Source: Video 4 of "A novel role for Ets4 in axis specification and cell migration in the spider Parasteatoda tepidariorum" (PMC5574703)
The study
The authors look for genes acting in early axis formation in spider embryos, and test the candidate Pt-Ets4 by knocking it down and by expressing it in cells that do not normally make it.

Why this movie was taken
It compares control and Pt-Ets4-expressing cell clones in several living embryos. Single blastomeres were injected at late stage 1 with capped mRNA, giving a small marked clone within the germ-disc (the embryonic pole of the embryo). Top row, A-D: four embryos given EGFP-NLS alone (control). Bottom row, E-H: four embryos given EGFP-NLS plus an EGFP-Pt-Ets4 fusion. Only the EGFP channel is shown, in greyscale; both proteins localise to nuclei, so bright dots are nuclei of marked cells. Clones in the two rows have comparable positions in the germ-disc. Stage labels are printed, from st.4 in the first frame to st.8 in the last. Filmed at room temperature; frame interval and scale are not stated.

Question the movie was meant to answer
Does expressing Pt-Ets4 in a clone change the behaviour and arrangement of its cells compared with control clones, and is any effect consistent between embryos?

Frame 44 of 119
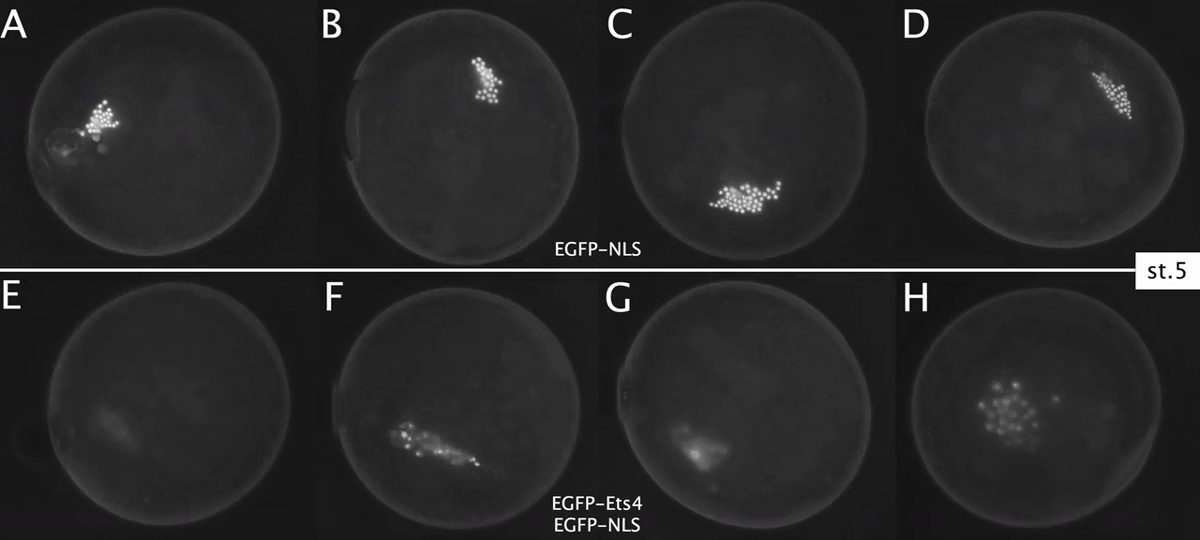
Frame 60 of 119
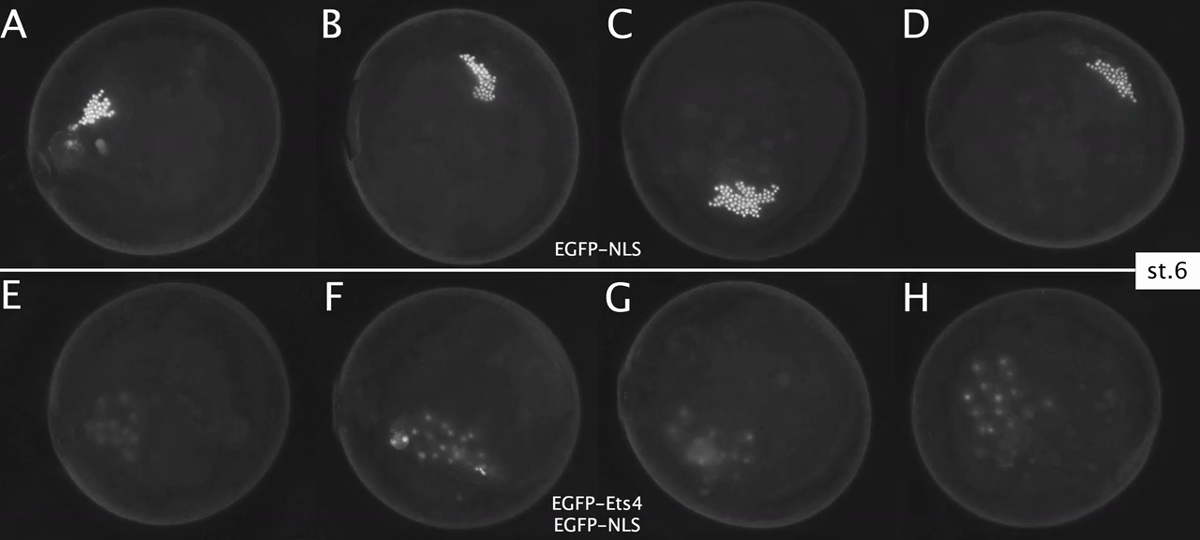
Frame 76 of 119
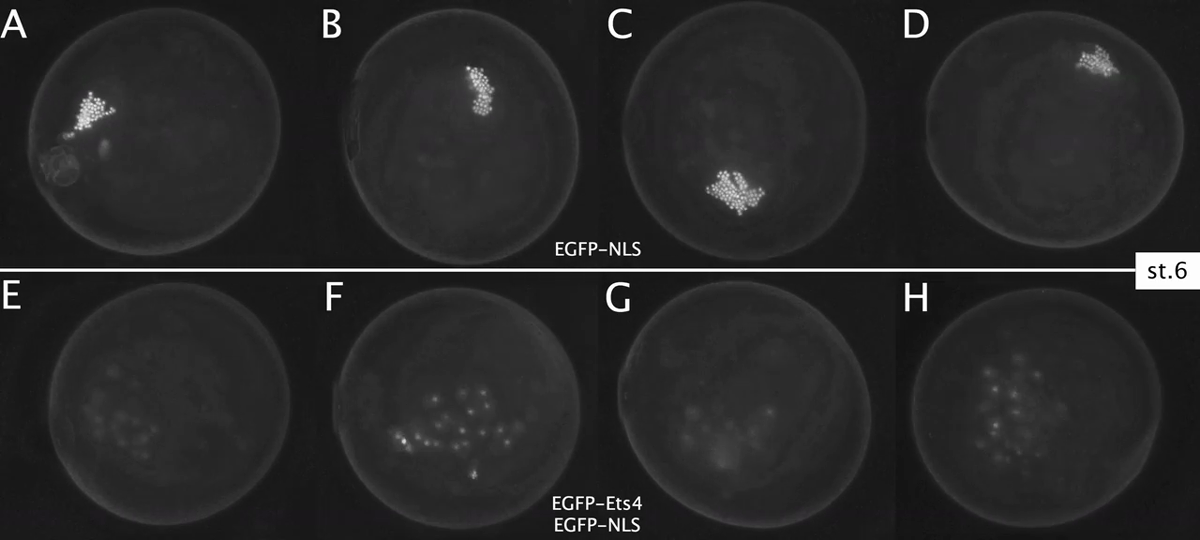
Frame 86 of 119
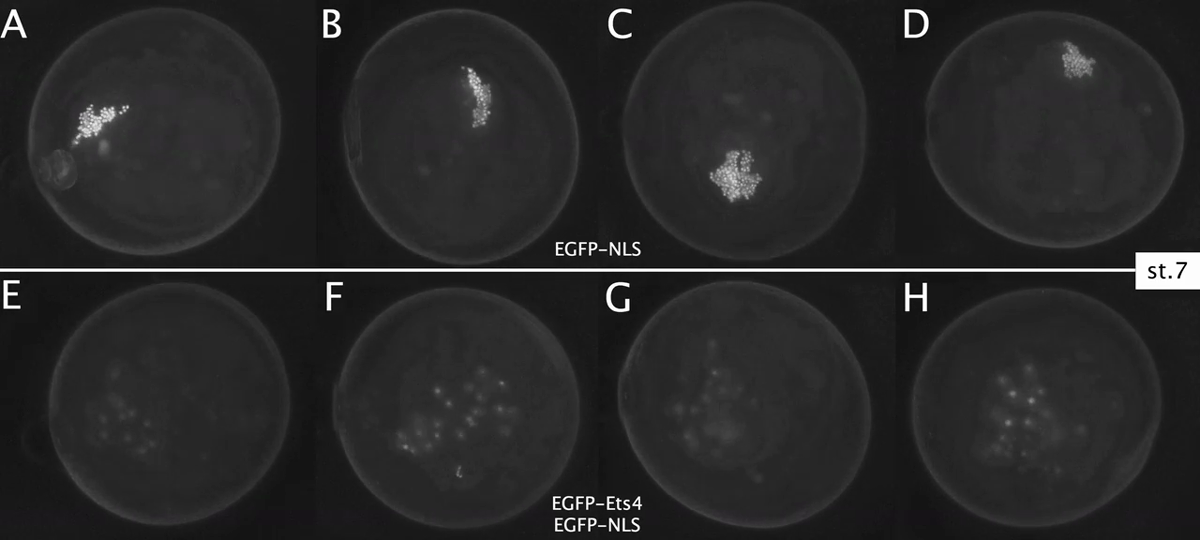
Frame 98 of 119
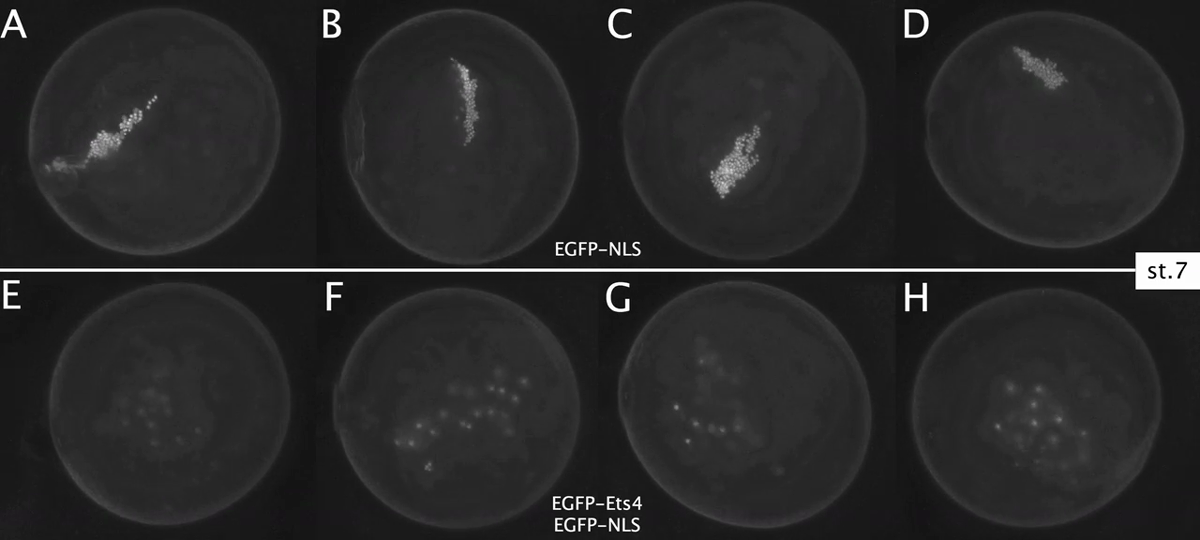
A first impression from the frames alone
Ectopic Ets4 cells scatter as individuals, whereas the cumulus that normally makes Ets4 moves as a group. Frames: after leaving order, nuclei in F, G and H separate, change neighbours and occupy broad areas; no marked group travels as a compact cluster. Established: cumulus cells migrate as a cohesive cluster toward the disc rim during stage 5. Inference: Ets4 may be enough for exit and motility but not for the cohesion or directional response of the cumulus, which may need other factors or the right position. Alternatively, excess Ets4 may overshoot normal function, or the cells may match a later, dispersing phase of the cumulus.

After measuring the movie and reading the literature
Ets4 cells scatter while the cumulus travels together
In five of five filmed spider embryos, cells forced to make Ets4 spread apart, whereas the natural Ets4-making group (the cumulus) travels as a compact cluster; the paper already reports the scattering and says that Ets4 alone does not make a working cumulus.

The contrast with the cumulus cannot be tested in this movie, where no cumulus is visible, and only one embryo in the set shows both populations. What the movie does show is scattering, in 4 of 4 Ets4 clones and 0 of 4 controls. Median hull area grows about 3.5 to 10-fold between frames 24-40 and 80-98, while controls change by 0.9 to 1.3-fold. E starts from a weak, blurred baseline and G has few spots. Spread usually begins in stage 5, frames 30-60 depending on clone and threshold. Controls mostly pass the threshold late, as they elongate, but A and D cross earlier at one setting each. Video 3 repeats the effect in one Ets4 clone against one control, making 5 of 5 and 0 of 5.

Whether cells scatter fully as individuals is less clear. In the main movie Ets4 nuclei exchange neighbours no more than controls, though dense controls are hard to link. In Video 3 the Ets4 clone keeps fewer neighbours in 2 of 3 windows. Individual residual motion is mostly higher in Ets4 clones, with overlap. Later, E and H drift coherently, as do controls, so this is probably embryo or germ-band movement.

In Video 3B the cumulus, followed from hand-placed seeds, crosses about 0.8-0.9 radii as a discrete spot. The clone centre moves about 0.02 radii and its radius grows under 20% by frame 170, then reaches almost twice the starting value by frame 242. A control clone is also nearly stationary (0.09 radii), so stillness alone says little. The clone's long compact phase, and cumulus dispersal after Ets4 knockdown, argue against reading the result simply as Ets4 lacking any role in cohesion.

The best explanation is a delaminating, mesoderm-like motile state without the full cumulus programme. Clones at stage 4 are positive for hb and twi and negative for dpp, one example each. Normal twi cells are themselves scattered beneath the disc by early stage 6, so the clones may simply behave as ordinary internalised mesoderm. Late cumulus dispersal, reported in other spiders, is another possible match. Missing adhesion, missing guidance and excess dose are all untested.

The nearest known paper is the source. It states that Ets4 cells lose contact and spread, that this is reproducible in this movie, and that Ets4 is not sufficient for a working cumulus whose cells need to migrate together. What remains is measurement, and one embryo in which a still clone sits beside a travelling cumulus. I score it as in the source paper, low interest.

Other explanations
Not exclusive of one another.

1. Ordinary internalised mesoderm behaviour, not a defective cumulus: about 50%, largely compatible with the best explanation. For: normal twi-positive cells are scattered under the disc at late stage 5 and early stage 6 (Fig 6 supplement 2D,E), the stage of scattering here; the authors make the same comparison. Needs clone fate markers after stage 4; none available. Against: twi in clones shown in one stage 4 example.

2. Normal late cumulus dispersal on a stage clock: about 30%. For: cumulus cells lose contact at early stage 6 in Acanthoscurria and disperse as the dorsal field forms in other spiders; 3B opens out mainly in stage 6. Against: 4 of 4 main-movie clones usually pass the spread threshold in stage 5 (only G reaches frame 60 at the strictest setting), H clearly (frames 42-46); in 3B the clone loosens while the cumulus is discrete.

3. Excess Ets4: about 20%. Clone level was not compared with endogenous level; untested.

4. Position away from the centre: about 15%. H lies near the centre of view at frame 22 yet scatters, but the disc centre is not visible in this movie.

5. Passive spreading by tissue movement: under 10%. 0 of 4 controls scatter, though residual ranges overlap.

6. Focus artefact: about 5% for the effect as a whole. It inflates uncertainty in early E and G, but F, H and 3B show resolved nuclei separating.

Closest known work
PMC5574703 (source; opened): nearest. Same movie, same scattering, same statements that cumulus cells must migrate together and that Ets4 is insufficient for a cumulus. Left as new: the numbers and, in 1 embryo, the near-stationary clone beside a migrating cumulus.

PMC7128004 (Acanthoscurria; opened by passages): normal cumulus cells lose contact and spread at the start of stage 6. Same late behaviour; different species, no ectopic Ets4.

PMC4618530 (Latrodectus, Cheiracanthium; opened by passages): cumulus internalises, migrates, then disperses as the dorsal field forms. Same late behaviour; no Ets4.

PMC4982120 (germ-disc formation): search abstract only, not opened. Akiyama-Oda and Oda 2010 (Hh/ptc and cumulus migration): seen only as cited in the source.

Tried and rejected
- Unseeded cumulus tracker: locked onto rim and glare; discarded. Replaced by a hand-seeded one, approximate.
- First Video 3 tracks included static rim spots; redone with a tighter mask.
- A blanket claim that neighbours are not exchanged: withdrawn. The main movie shows no excess, but in Video 3 the Ets4 clone keeps fewer neighbours in 2 of 3 windows.
- 'Controls never spread before frame 90': withdrawn. A and D cross a threshold earlier at one setting each.
- Roughly eightfold hull growth taken from single frames: replaced by window medians, about 3.5 to 10-fold.
- Late drift of E and H as active group migration: rejected, controls drift too.
- G tracks at 58-98 and early E: too few or too blurred.
- Video 2: cannot test dispersal, signal lost at depth.

